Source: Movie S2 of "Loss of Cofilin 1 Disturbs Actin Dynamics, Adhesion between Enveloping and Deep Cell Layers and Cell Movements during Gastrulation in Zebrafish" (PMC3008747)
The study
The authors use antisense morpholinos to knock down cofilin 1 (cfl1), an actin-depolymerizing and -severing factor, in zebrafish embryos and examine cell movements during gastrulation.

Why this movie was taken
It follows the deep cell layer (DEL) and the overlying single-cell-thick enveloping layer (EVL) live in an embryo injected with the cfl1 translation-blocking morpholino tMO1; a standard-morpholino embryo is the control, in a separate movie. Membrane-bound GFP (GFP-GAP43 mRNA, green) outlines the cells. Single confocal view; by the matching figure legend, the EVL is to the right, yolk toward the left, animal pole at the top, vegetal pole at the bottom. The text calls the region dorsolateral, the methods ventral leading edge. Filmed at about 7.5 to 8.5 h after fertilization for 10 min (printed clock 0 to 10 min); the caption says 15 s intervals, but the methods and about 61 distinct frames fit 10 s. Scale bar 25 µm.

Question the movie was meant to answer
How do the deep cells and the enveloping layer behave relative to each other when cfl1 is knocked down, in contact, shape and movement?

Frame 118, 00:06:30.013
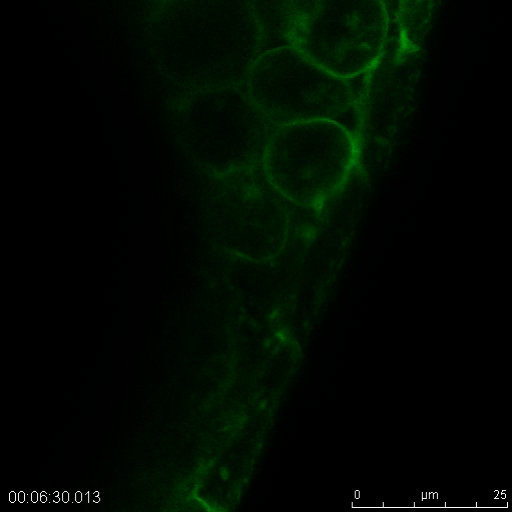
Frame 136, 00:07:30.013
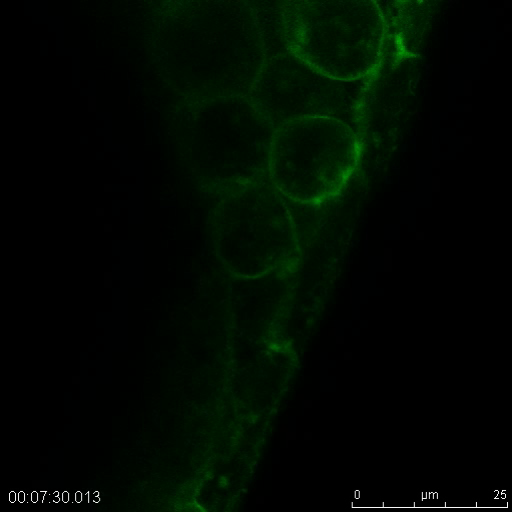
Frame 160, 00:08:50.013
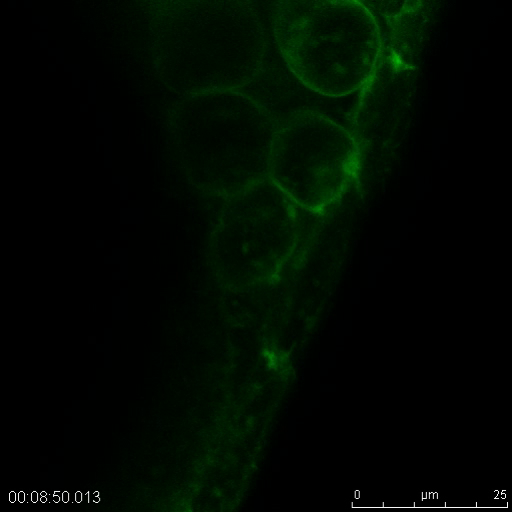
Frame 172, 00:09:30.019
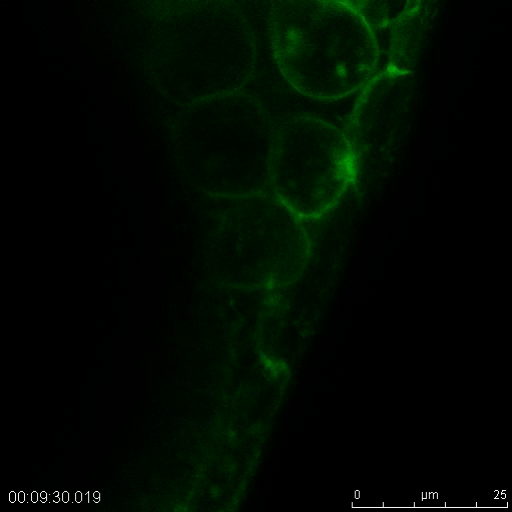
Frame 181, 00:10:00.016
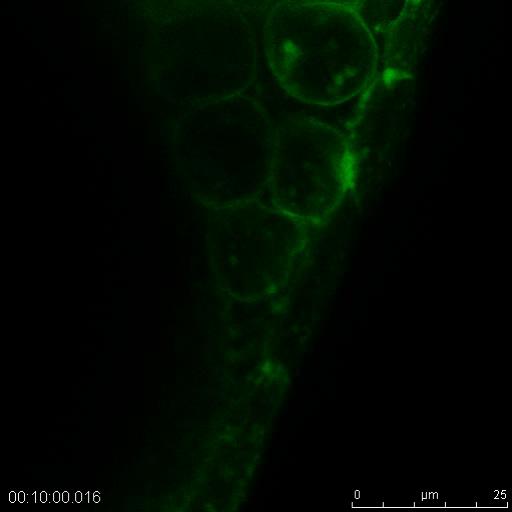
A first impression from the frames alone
The deep cell–EVL contact condenses into a bright focus with membrane fans radiating into the deep cell. Seen: the membrane signal on the second cell's EVL flank gathers from about 8 min. By 9 min 20 s it is the brightest structure in the cell, with short streaks reaching into the cell body, and it persists to 10 min while hardly moving. Known: GFP-GAP43 marks membrane, so this is extra, folded or tangentially cut membrane rather than direct evidence of adhesion proteins or actin. Inference: a contact that shrinks while the cell stays anchored could pile membrane into folds or tubules, either by pulling on a small adhesion or by taking up membrane from it. If slowed actin turnover keeps such a contact from dissolving, this would be an over-stabilised attachment. The background and simple rounding do not predict an inward fan.

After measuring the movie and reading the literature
Membrane bright spot at an inner-cell contact
In one fish embryo with little cofilin, one inner cell gathered extra bright membrane within about 80 seconds where it touches the covering layer, probably beside a seam between covering cells; a normal embryo has bright spots too, but none measured there grew this fast, and the cause is untested.

What counts against the larger claim comes first. This is one event at one contact in one knockdown embryo. Cofilin's role, the owner of the membrane and its folding are untested, and the movies here cannot test them.

Zebrafish deep cells lie beneath a thin covering sheet, the EVL. Late in this film, one deep cell's EVL contact brightens 1.66-fold in about 80 s and stays bright for the last minute, while the rest of the cell and the EVL interior are flat. In a blind scan of bright points it gives 2 of the 17 windows, out of 569, that rise 1.4-fold or more; those listed elsewhere are much dimmer places. Weaker maxima occurred earlier at the same flank.

Three parts of the description fail or weaken. The spot moves, at 1.25 µm/min, with the surrounding tissue. The contact length fluctuates rather than steadily shrinking. The 'fan' is an inward-biased halo with one short streak in five frames, at changing angles.

A spur joins the spot to the outer side, and a notch in the embryo outline lies just beyond it in 11 of 11 sampled frames. The spur runs parallel to two clear EVL-EVL junctions. I infer that it is another such boundary. Shared speed alone is weak evidence, because the deep cell's own rim moves equally fast. At such boundaries EVL cells are known to make basal protrusions (PMC2700972), but those attach mainly to other EVL cells, whereas the excess here lies mainly on the deep-cell side. Deep-cell folds are therefore also possible. A tilted cut of one flat membrane should dim, not brighten; a small shift onto existing folds remains possible.

The control gives a mixed answer. It contains bright foci, one on a deep cell's EVL face with an inward lump and one at a deep-cell vertex. The EVL-face lump was already bright at the start and did not grow comparably (mean 137 to 149). In the matched scan 3 of 492 control windows rose 1.4-fold, none at a comparably bright contact. Display ceiling, approximate scale and one embryo limit this null. Bright foci are not peculiar to the knockdown; rapid growth was seen only there, once.

Figure 7 prints the spot at 10:00 without a label, and the passages read discuss gaps instead. The likeliest reading, at about 50%, is membrane gathering at a multicellular contact under remodelling. Over-stabilised attachment stays possible at about 12%, unsupported by a marker or a replicate.

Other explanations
1. Section shift onto an EVL vertex, ridge or already stacked membrane (about 25%). For: single plane; the cell's upper rim dims about 65 to 45 at 7-8 min; broad oblique patches at this flank early on. Against: cell radius steady at 43-47 px, flat references. Not testable without z. 
2. Over-stabilised attachment through slow actin turnover (about 12%). For: the cell keeps the contact; the paper reports denser F-actin at morphant cell boundaries; rapid growth was seen in the knockdown and not in the control. Against: control also has bright foci; brightness fluctuates; the label reports neither adhesion nor actin; one embryo each. 
3. Membrane uptake or vesicle delivery (about 8%). For: vesicle-like spots near the flank from f130; in the control a lump moves inward from the EVL line. Against: no budding seen here. 
4. Gain, bleaching or display artefact (under 2%): excluded by flat references.

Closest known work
Nearest opened: PMC2700972, electron micrographs of basal protrusions at EVL-EVL interfaces in gastrulating zebrafish, and EVL-dependent deep-cell attachment. Same place and stage; differs in being fixed and without cofilin. Left as new: one live, roughly 80 s build-up of membrane signal at one such site. 
PMC3008747 (opened): same embryo; gaps described, spot printed but not discussed. 
PMC3102083 (opened): long bridges between epiblast daughters, not in the EVL; unlike this short spot. 
PMC2853574 (opened): E-cadherin lost from junctions in Chp morphants; fixed protein stain. 
PMC3744077 (abstract only): deep-cell intercalation near the EVL.

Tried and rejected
Gain, bleaching, repeated frames. One flat tilted membrane: should dim (assumed blur). Stationary anchor. Steady contact shrinkage. Stable multi-spoke fan. 'The control shows the same growth': my first draft leaned on this; the matched scan found 3 of 492 control windows rising 1.4-fold or more against 17 of 569 here, none of the 3 at a comparably bright contact, so I withdrew it. Limits: control matched only by apparent cell size, it dims slightly over time (p97 102 to 85) and its vertex focus nears the display ceiling at 248, which compresses rises; windows overlap, so they are not independent events. Transplant movies: wrong label.

